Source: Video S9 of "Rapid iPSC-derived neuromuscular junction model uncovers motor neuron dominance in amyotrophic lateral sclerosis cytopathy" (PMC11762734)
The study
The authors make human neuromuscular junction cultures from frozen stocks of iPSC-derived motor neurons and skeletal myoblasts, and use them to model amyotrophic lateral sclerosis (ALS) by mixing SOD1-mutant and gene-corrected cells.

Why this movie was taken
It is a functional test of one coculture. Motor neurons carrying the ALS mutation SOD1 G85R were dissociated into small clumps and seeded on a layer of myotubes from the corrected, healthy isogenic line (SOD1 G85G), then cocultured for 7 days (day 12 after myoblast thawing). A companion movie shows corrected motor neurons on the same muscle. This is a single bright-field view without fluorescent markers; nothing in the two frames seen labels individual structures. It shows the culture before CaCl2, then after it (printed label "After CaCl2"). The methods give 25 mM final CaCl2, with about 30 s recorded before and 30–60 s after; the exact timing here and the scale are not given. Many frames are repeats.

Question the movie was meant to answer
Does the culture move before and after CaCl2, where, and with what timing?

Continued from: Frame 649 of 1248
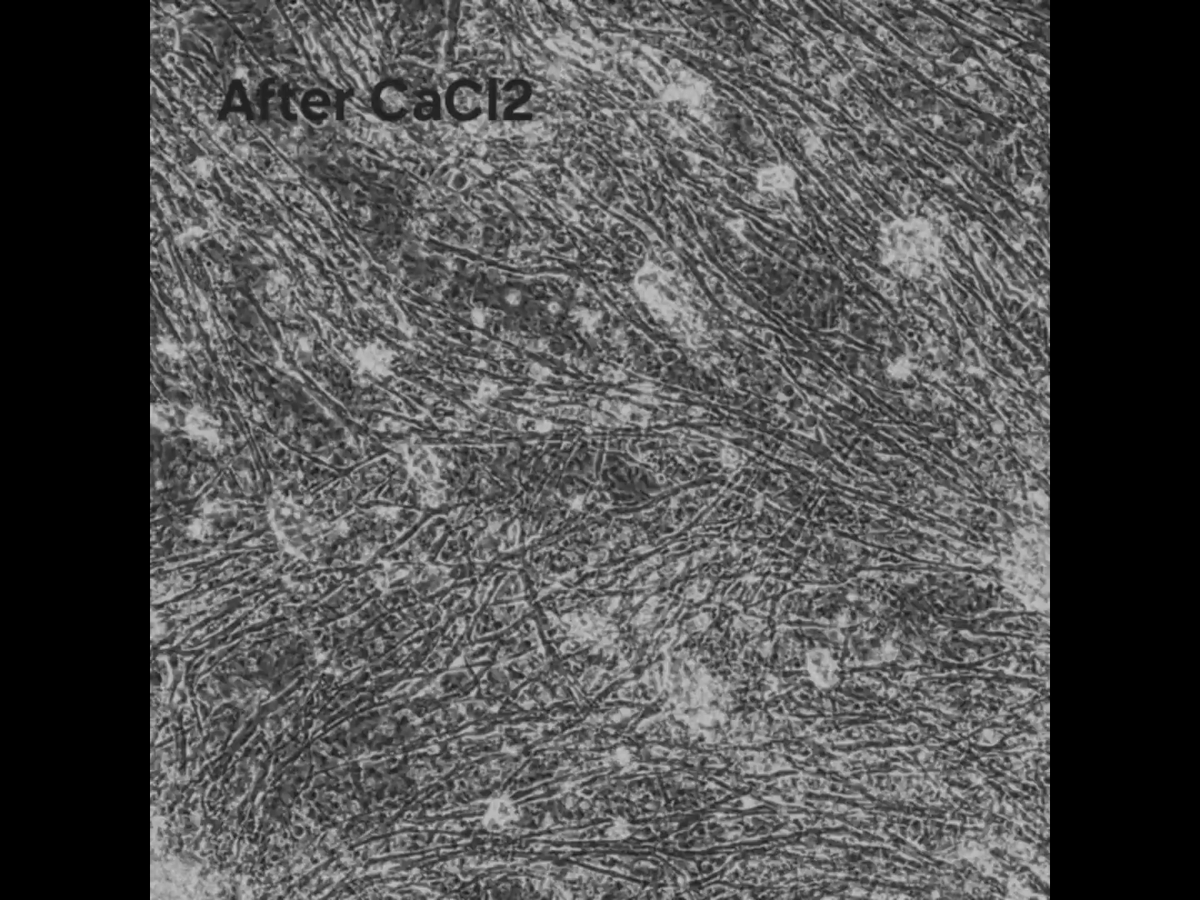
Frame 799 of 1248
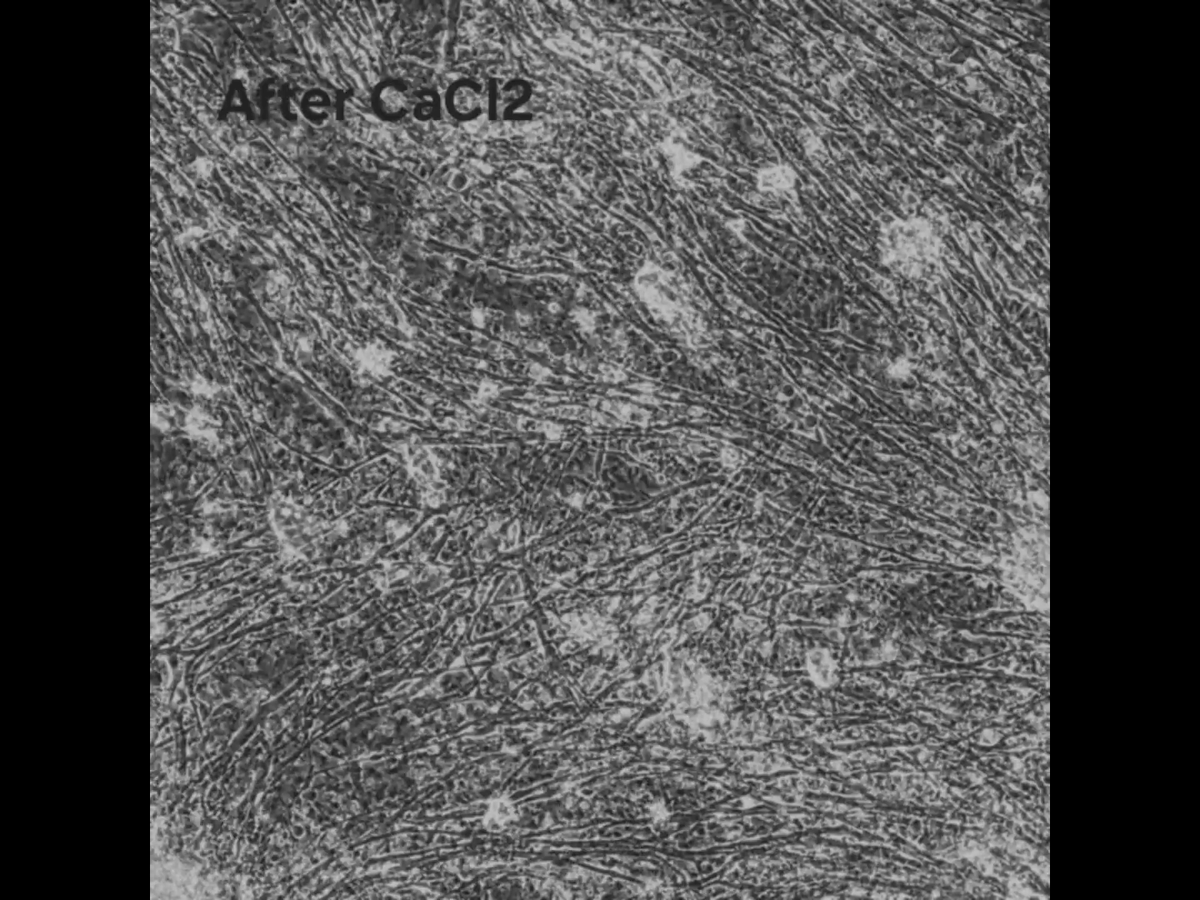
The healthy myotubes remain relaxed through a longer stretch after CaCl2. Fibres around the elongated clump near the centre and at the bundle meeting point keep their spacing and course, and the large probable motor neuron clumps stay put. No step, beat or recoil is visible anywhere in the sheet, so there is no sustained or spreading contraction in this period.

The movement is in loose material. A body near the upper margin creeps steadily inward, changing outline as if tumbling, while two bodies near the lower margin drift toward the edge and one leaves view. A fainter, blurred body crosses the upper sheet faster, probably higher in the medium where flow is quicker. None pulls fibres with it or returns, so residual flow fits better than muscle force.

Because the same myotubes shortened during the addition, muscle unable to contract is no longer a good explanation for this rest. The SOD1 G85R neurons may be silent or transmit weakly under high calcium, or no input is reaching threshold. The companion culture on the same muscle helps judge whether such a pause is unusual.

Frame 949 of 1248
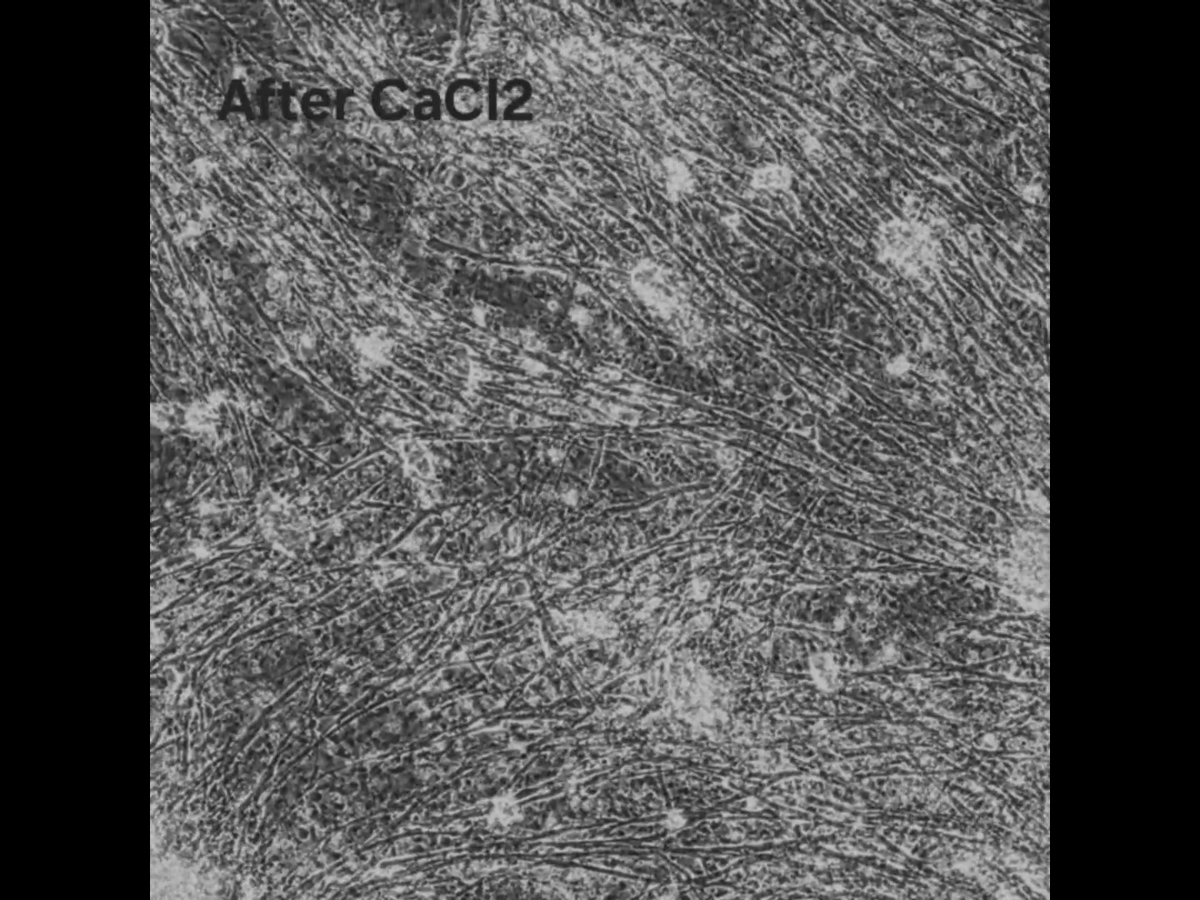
The healthy myotubes contract again, first locally and then across the sheet. They stay at rest until about frame 871. Fibres on the left flank above the bundle meeting point then shorten abruptly, carrying the probable motor neuron clump there toward the upper margin by about a quarter of its width within some fifteen frames, together with the straight bundle's fibres and a small clump nearer the centre. The pull slows, holds, and eases by about a seventh.

At about frame 919 nearly the whole sheet follows, lower half first and upper half within about three frames. Fibres move fast, then progressively more slowly, until by the end they are displaced by about 0.4% of the field's width, and by 1% where they move most. Lower fibres shift rightward, the lower right corner downward and the left flank upward, close to the pattern seen during the addition. Clumps are carried along in directions that differ by region, and the large upper-right clump moves only slightly, so this is not stage drift.

Abrupt onset followed by a decelerating pull fits active contraction spreading through mechanically or electrically coupled myotubes. The medium is calm, so flow is no longer needed as the trigger. Transmission from SOD1 G85R motor neurons and direct calcium excitation of the muscle could each start it.

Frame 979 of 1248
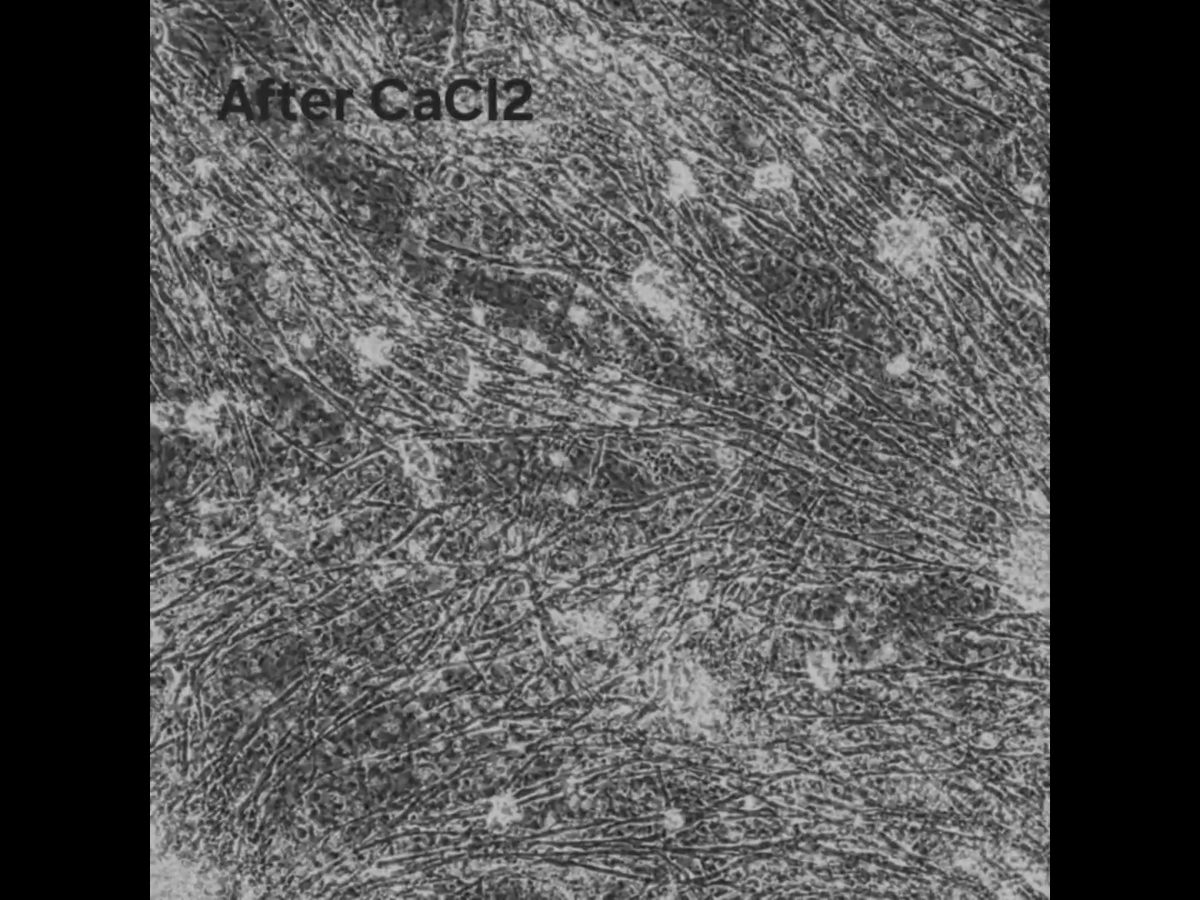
The muscle partly relaxes and starts to shorten again. Through most of this short interval fibres in both halves of the sheet recoil toward their earlier positions, losing roughly a quarter to a third of the sheet-wide shortening. The clump on the lower right flank moves back up and the lower-margin fibres move back left, reversing the contraction's directions. On the left flank the recoil is smaller, and the clump is drawn upward again by about frame 976, while the lower right and upper sheet are still relaxed.

Relaxation after an abrupt pull is the expected signature of muscle: calcium returns to the sarcoplasmic reticulum, force falls, and the stretched neighbours and substrate pull the fibres out. Passive slippage would not reverse. Because the return is incomplete when the left flank starts to pull, tension is probably adding up, as in an unfused tetanus.

The left flank, which was also first to contract after CaCl2, again leads. It may contain the most excitable myotubes or the best-connected ones, but neither nerve terminals nor electrical activity is visible, so a SOD1 G85R motor neuron pacemaker is only one possibility.

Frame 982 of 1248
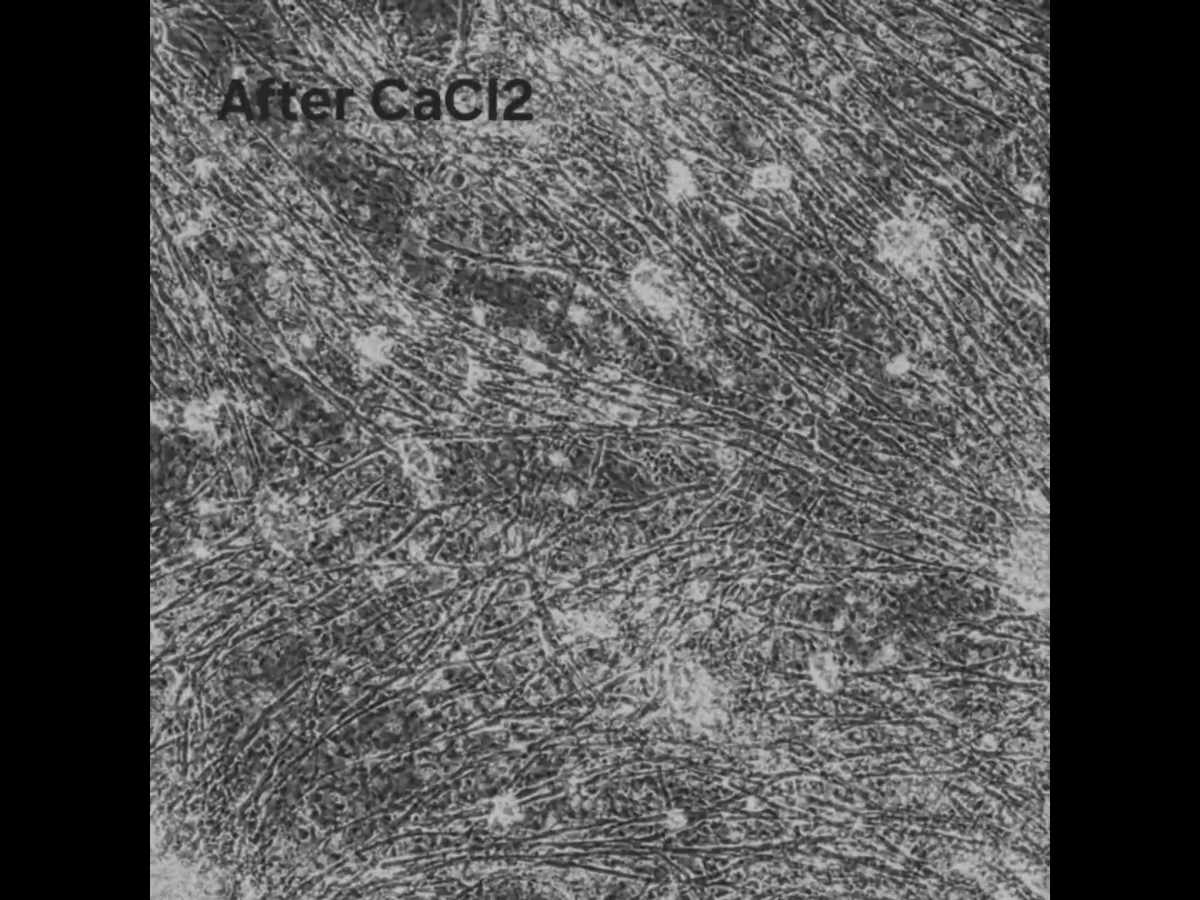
The muscle contracts again across nearly the whole sheet. Within three frames fibres above and below the bundle meeting point return to the shortened position they had just lost. The clump on the lower right flank and small bodies near the lower margin move rightward and down along the grain, while fibres in the upper sheet move in their own, different directions. Most regions shift by about 0.1% of the field's width and the lower right and upper margins by up to 0.4%. The left flank, already shortened, moves little.

Because the step retraces the preceding recoil and each region moves in its own contraction direction, it is a renewed shortening and not stage movement or passive slip. It looks sharper than the earlier onset, perhaps because a few frames of the recording were held and then caught up, so its speed should not be measured.

A second sheet-wide contraction shows that the myotubes can be activated repeatedly and nearly together. Propagation between coupled fibres, shared motor neuron input, or mechanical pulling of one fibre on the next could each do this. The movie cannot tell whether the SOD1 G85R neurons supplied the trigger or high calcium excited the healthy muscle directly.

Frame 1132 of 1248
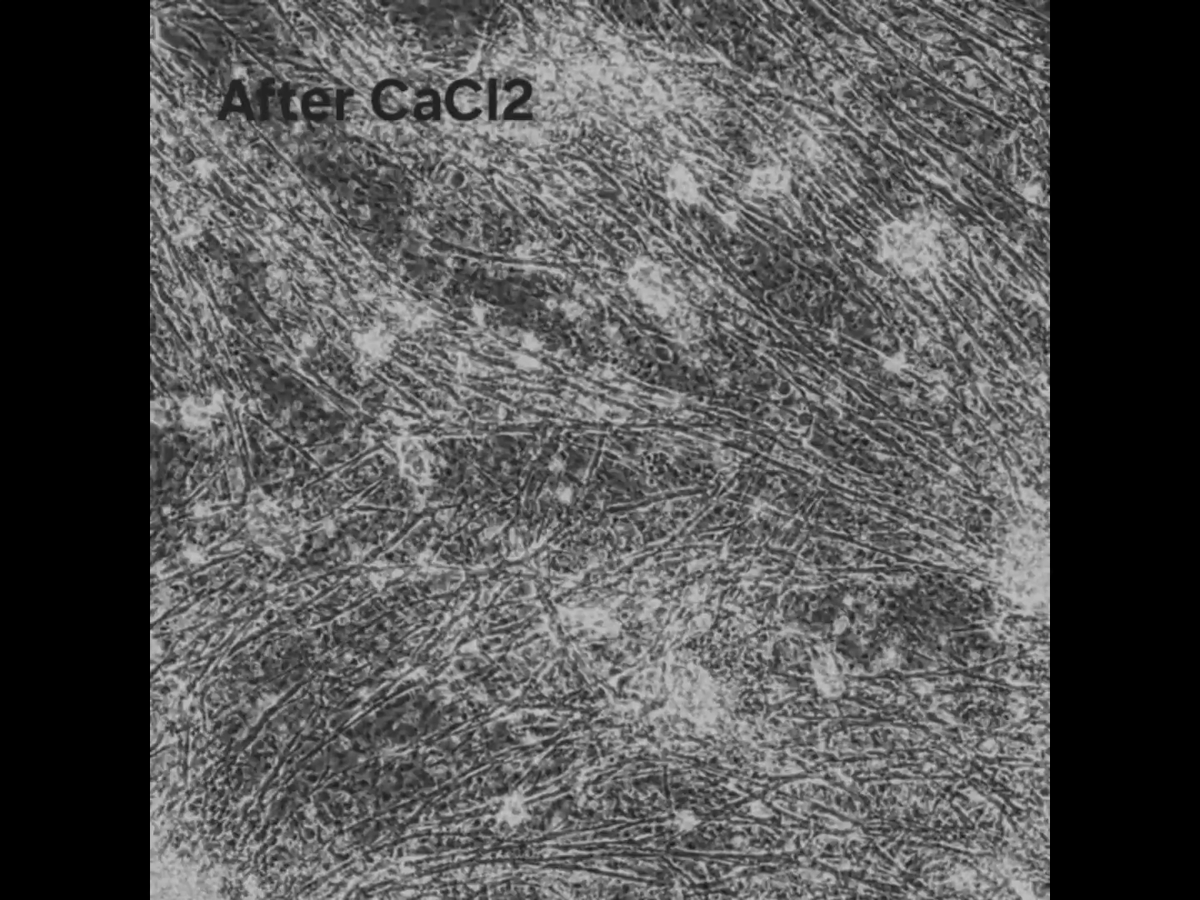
The muscle sheet contracts rhythmically while its shortening builds up. After the sheet-wide contraction that opens the interval, fresh pulls begin at about frames 1018, 1057, 1087 and 1117, roughly every 30 to 39 frames. Each starts in most regions within about three frames, slows, and gives way to a pause or slight recoil before the next. Each pull advances the fibres by only about 0.05–0.1% of the field's width and little of it is given back, so the steps accumulate. Two small clumps near the lower margin are ratcheted rightward, the lower right clump moves less, and left-flank bodies move toward the meeting point or upward.

Nearly synchronous, repeated steps with incomplete relaxation fit an unfused tetanus passing into contracture: activation returns before the sarcoplasmic reticulum has cleared the calcium. High external calcium could slow that clearance or sustain entry. Shared timing across the sheet points to coupling between myotubes or to a common input.

Short parallel ridges below the straight bundle become clearer, probably because the sheet is being strained there, although slight softening of focus could contribute.

A rhythm is what repeated motor neuron firing would produce, but cultured myotubes can also fire spontaneously. SOD1 G85R transmission is therefore possible and unproven.

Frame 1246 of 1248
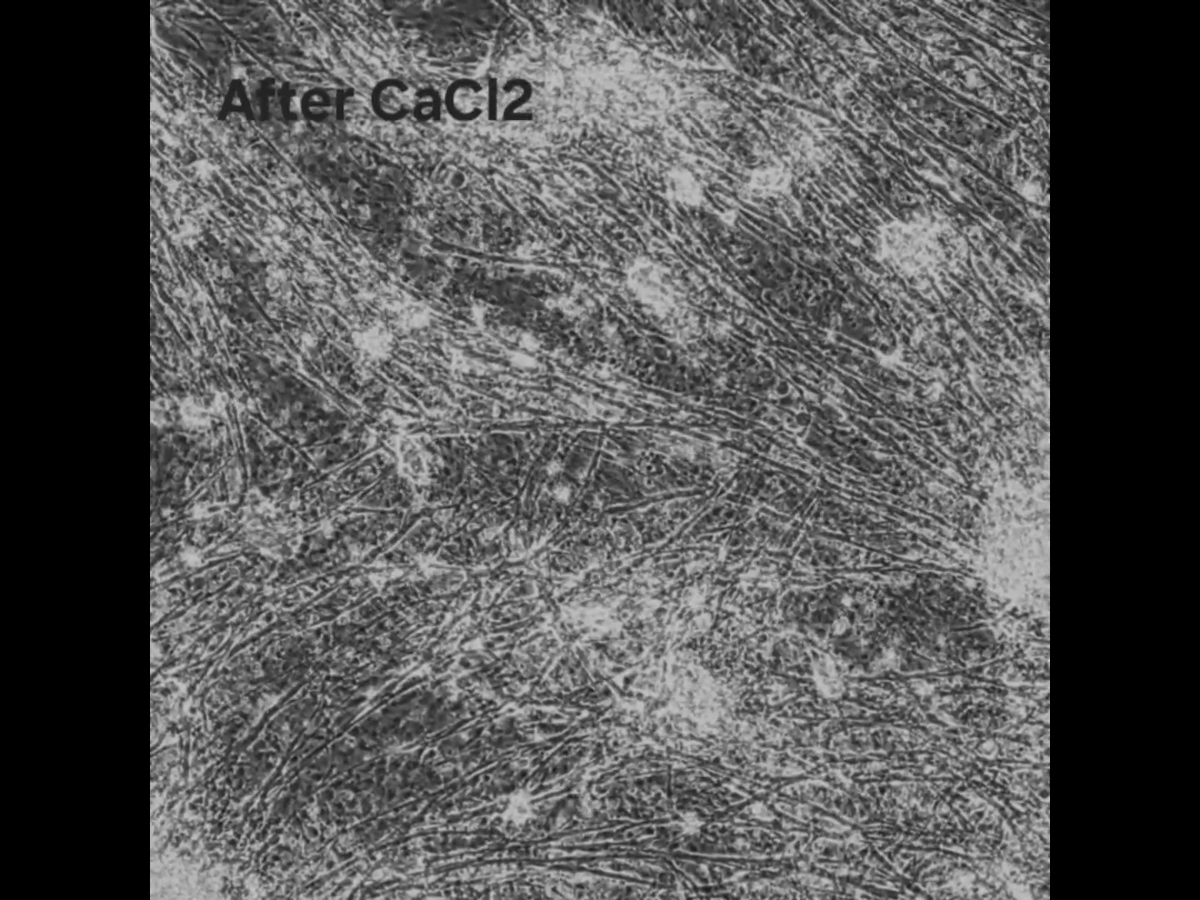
The muscle keeps contracting rhythmically to the end of the recording, with smaller steps and growing net shortening. New pulls begin at about frames 1150, 1186 and 1219, continuing the roughly 30–36-frame rhythm. Each advances the fibres by about 0.06% of the field's width and is followed by only slight recoil. Typical fibres end about 1% of the field's width from where they lay before CaCl2, and some near the margins twice that.

At the right edge, the probable motor neuron clump is drawn inward and upward over the ends of the converging myotubes, so it covers about a third more of the field there than at frame 1132. Two clumps near the lower margin are carried on rightward. The upper margin becomes paler and less sharp, as it would if contracted tissue bunched or lifted out of focus.

This movie shows no contraction before CaCl2, one during the probable addition, and repeated, nearly synchronous contractions long after it. The healthy muscle can therefore shorten and be activated again and again in a culture whose only motor neurons carry SOD1 G85R. Whether those neurons drive it, or high calcium excites the myotubes directly, needs a receptor blocker and muscle without neurons; how much the mutation weakens the response needs the companion culture.

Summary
In this coculture, SOD1 G85R motor neurons should drive corrected myotubes by calcium-triggered acetylcholine release. Raised CaCl2 should increase release per impulse, but it can also dampen neuronal firing or act directly on muscle. Scale and elapsed time are unknown, so times are frame numbers and movements are fractions of the field's width.

Before treatment (61–400) the muscle is still. Ripples and glare, probably from adding CaCl2, sweep the sheet from 403 to about 505. During them, from about 436, the sheet contracts as a whole, typically by 0.3% of the field. It peaks near 451–457 and is mostly relaxed by 499. The "After CaCl2" label appears by 535, and the muscle then rests until about 871 while loose bodies drift over it.

At 874 the left flank shortens abruptly, and at about 919 nearly the whole sheet follows in much the same pattern as during the addition. It relaxes by about a quarter to a third (949–979), shortens again by 982, and then contracts about every 30–39 frames to the end. Relaxation becomes slight, so shortening builds up to about 1% of the field, and 2% in places.

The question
Does the culture move, where, and when? Before CaCl2 no contraction is visible, although many frames repeat and a held image cannot be fully excluded. During the probable addition there is one sheet-wide contraction, starting in the lower half some 30 frames after the first ripple, and then relaxation. After the label there is a pause of about 340 frames. Contraction then starts on the left flank (874), spreads to almost the whole sheet (919) and becomes rhythmic and nearly synchronous (about 979, 1018, 1057, 1087, 1117, 1150, 1186 and 1219).

The SOD1 G85R coculture therefore does contract after CaCl2. The cause is not shown: motor neuron transmission, direct excitation of myotubes by calcium, and, for the first contraction, stretch by the flow remain possible. In an earlier coculture of thawed SOD1 G85R neurons with mouse C2C12 myotubes, spontaneous contractions were very few. They were more evident with corrected neurons, absent in muscle alone, and reduced by a neuromuscular blocker (PMC9657726).

Another movie of the paper, Video S8, probably the corrected-neuron companion, also rests before CaCl2, deforms during the addition and later contracts in cycles. Its cycles relax more fully than the late ones here. With one field each and unknown scale and speed, that is a lead and not a measured defect.

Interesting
1. Relaxation nearly disappears as the rhythm goes on (982–1246). Calcium clearance in the myotubes may fail under high calcium, or activation may outpace it. I am confident of the movement and unsure of the cause. Test with muscle calcium imaging, and compare G85R with corrected neurons at matched speed over many fields.

2. The left flank starts the contraction at 874, 45 frames before the rest, and shortens early again near 976. It may hold the best-innervated or most excitable myotubes. Confidence is high for the timing at 874, moderate for 976 because the recording may have held frames, and low for the reason. Map neurons, receptors and voltage there; add tubocurarine and muscle without neurons.

3. The first contraction coincides with the addition, so it may be a response to flow and not to calcium. Its pattern closely matches the later contraction in calm medium, which argues for real muscle shortening over an optical effect. Test with a matched addition of calcium-free medium, an osmolarity control, and gentle perfusion.

4. The right-edge clump is drawn over converging fibre ends, while the upper margin pales and blurs. Tissue may be bunching or beginning to lift, which would weaken force transmission. Confidence is moderate for the clump, low for lifting. Test with wider-field z-stacks.

